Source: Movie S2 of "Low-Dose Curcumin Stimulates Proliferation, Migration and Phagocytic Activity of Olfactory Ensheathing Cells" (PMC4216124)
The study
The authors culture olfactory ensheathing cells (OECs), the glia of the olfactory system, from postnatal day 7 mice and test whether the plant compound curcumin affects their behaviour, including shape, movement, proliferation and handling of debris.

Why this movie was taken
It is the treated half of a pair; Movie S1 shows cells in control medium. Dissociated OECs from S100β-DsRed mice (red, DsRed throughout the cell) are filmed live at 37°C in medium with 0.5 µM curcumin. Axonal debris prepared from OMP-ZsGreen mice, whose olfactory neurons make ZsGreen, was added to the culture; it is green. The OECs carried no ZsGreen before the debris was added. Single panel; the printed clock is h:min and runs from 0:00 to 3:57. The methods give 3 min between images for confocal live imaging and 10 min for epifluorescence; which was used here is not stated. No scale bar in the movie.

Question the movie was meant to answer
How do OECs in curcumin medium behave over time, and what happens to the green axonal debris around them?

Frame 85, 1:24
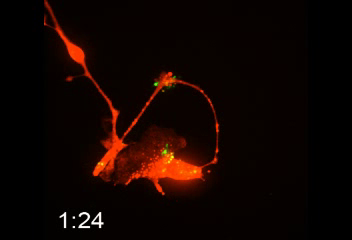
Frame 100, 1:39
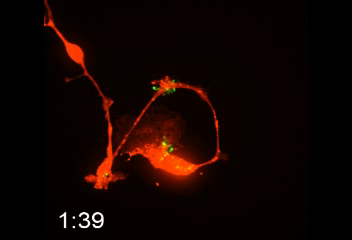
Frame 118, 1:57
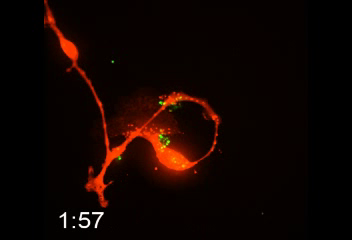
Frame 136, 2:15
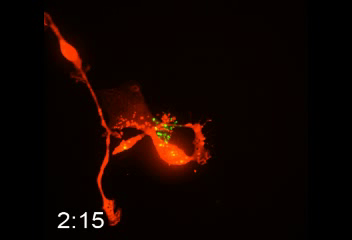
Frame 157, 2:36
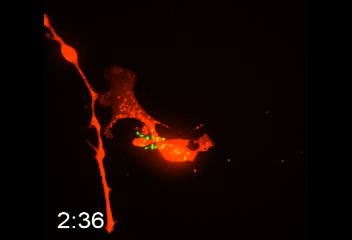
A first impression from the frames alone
Glial process retraction reels a distant debris cluster to the cell body. Seen: a multi-particle ZsGreen cluster far from the body travels to the lamellipodium base by 2:15 while its strand shortens and the body barely moves. Between about 2:24 and 2:30 most of it crosses the neck to the spindle lobe. Established: OECs engulf debris, usually pictured as capture by lamellipodia next to the particle. Inference: the cell harvests debris by retracting a process that carries it, so collection reaches well beyond the sheet. Surface actin flow, or elastic recoil after adhesion release, could also contribute.

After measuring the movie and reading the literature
Shrinking glial strand carries debris to cell body
In the one cell where it could be seen, a clump of nerve debris already stuck to a long thin strand of an olfactory glial cell came to the cell body as the strand shortened; the movie is labelled drug-treated, but the paper's own figure shows the same cell as an untreated control.

No test here establishes the cause: the strand was not cut, myosin was not blocked, and there is no marker showing whose strand it is. One check went against the first reader's claim: for the first hour and a half debris movement did not follow strand shortening. The count is one event in one cell.

What is seen is clear. A clump of green axonal debris sits on a long thin strand of a red olfactory ensheathing cell (OEC) from the first frame. Between 1:30 and 2:15 its distance to the body falls from 78 to 31 pixels; from 1:42 to 2:12 it moves at 0.99 px/min and the body at 0.27. Over 1:45-2:09 the strand between them shortens from 123 to 80 pixels and its middle third swells from about 3 to 11 pixels. The green fraction left of a fixed line at the neck rises from 0.08 to 0.71 (2:21-2:30), but falls back later, and includes a second clump already at the body.

Earlier, the far arm lost about 70 pixels while the clump hardly moved and the near arm grew, because the body travelled away. Then the clump's speed rose about fourfold, from 0.34 to 1.51 px/min, in the same 1:51-1:54 step in which the far spindle began to move. Length was lost close to the clump, while a bead nearer the body kept its distance. This suits a strand contracting or recoiling once its anchors let go, more than a winch at the body. The position-length correlation of -0.97 is partly built in and falls to -0.21 for step changes. I put passive carriage by strand contraction at about 65%. Capture where the strand crosses the sheet, sliding, or a second thin cell remain open. Uptake and foraging are untested, and capture was never seen.

Fig 5G shows this very cell, labelled control, with arrows on the clump on the strand at 1:30 and at the body at 3:30; the text says control cells had a long process that extended and retracted. The paper does not join the two. The deposited S1 file shows the cell that Fig 5H labels curcumin, so files or panels are swapped and nothing here can be credited to curcumin. Figs 4, 6 and 7 do not show the event. The other movie had no debris-laden strand.

In zebrafish microglia, capture on a distant branch followed by transport to the body is established (PMC9674339). What is left is a single OEC example. The label conflict is the most useful thing to pass on.

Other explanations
Elastic or contractile recoil after adhesion release (a form of the above): the shared 1:51-1:54 step favours it; no force data. About 60% as main driver.
Independent sliding along the strand by surface actin flow: for it, step correlation is poor and the cluster-bead distance halves; against it, that section shortens and fattens, and the red tuft stays beside the cluster. About 15%.
The sheet or neck catches the strand where they cross and draws it in: the strand overlies the sheet from about 1:45 and the cluster moves to the crossing; a projection cannot exclude contact force. About 15-20%.
Strand belongs to a second thin cell: the distal spindle resembles the neighbour's slim body and merges into the main body after 2:30. About 20%, not exclusive of the others.
Body moving to a stationary cluster: rejected for 1:42-2:12, true for part of the earlier approach.
Artefact (triplicate frames, saturation, overlap): limits precision only; under 3%.

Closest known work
Nearest: PMC9674339 (opened in passages), zebrafish microglia in vivo: phagosomes form at the tips of long extensions (about 20 um) and are transported to the cell body. Same: debris on a distant process ends at the soma. Differs: internal phagosomes of single apoptotic neurons in microtubule-containing branches. Left as new: one OEC example with a many-particle clump on a contracting strand, inside or outside unproved.
PMC9581057 (opened): macrophage protrusions engulf myelin and retract, pulling it in; short range.
PMC4553390 (opened): zebrafish microglia extending and retracting processes to dying neurons.
PMC5498622 (opened): OEC trailing process collapses and retracts under rear myosin II inhibitor, so retraction need not be driven by myosin II there; no debris.
PMC7642263 (opened): OECs engulf necrotic bodies; no process-borne delivery in the passages read.
PMC8060502 (opened): review; nothing on it in the passages read.
PMC3791455 (abstract only): macrophage hook and shovel.
PMC11115728 (OEC lamellipodia) not available.

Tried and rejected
Position-length correlation as proof of reeling: shared endpoint, step correlation -0.21. Red tuft as an independent landmark: the measuring window follows the green, so downgraded to weak. Length trace at 2:12 failed. Automatic spindle-tip finder failed at several times; hand-read tips used. Green loss as internalisation: total falls from about 17k to 8k, but bleaching and overlap with saturated red are not separable. Calibration from the Fig 5 bar dropped because aspect ratios differ. A search for a published correction of the labels found none, which is weak evidence.

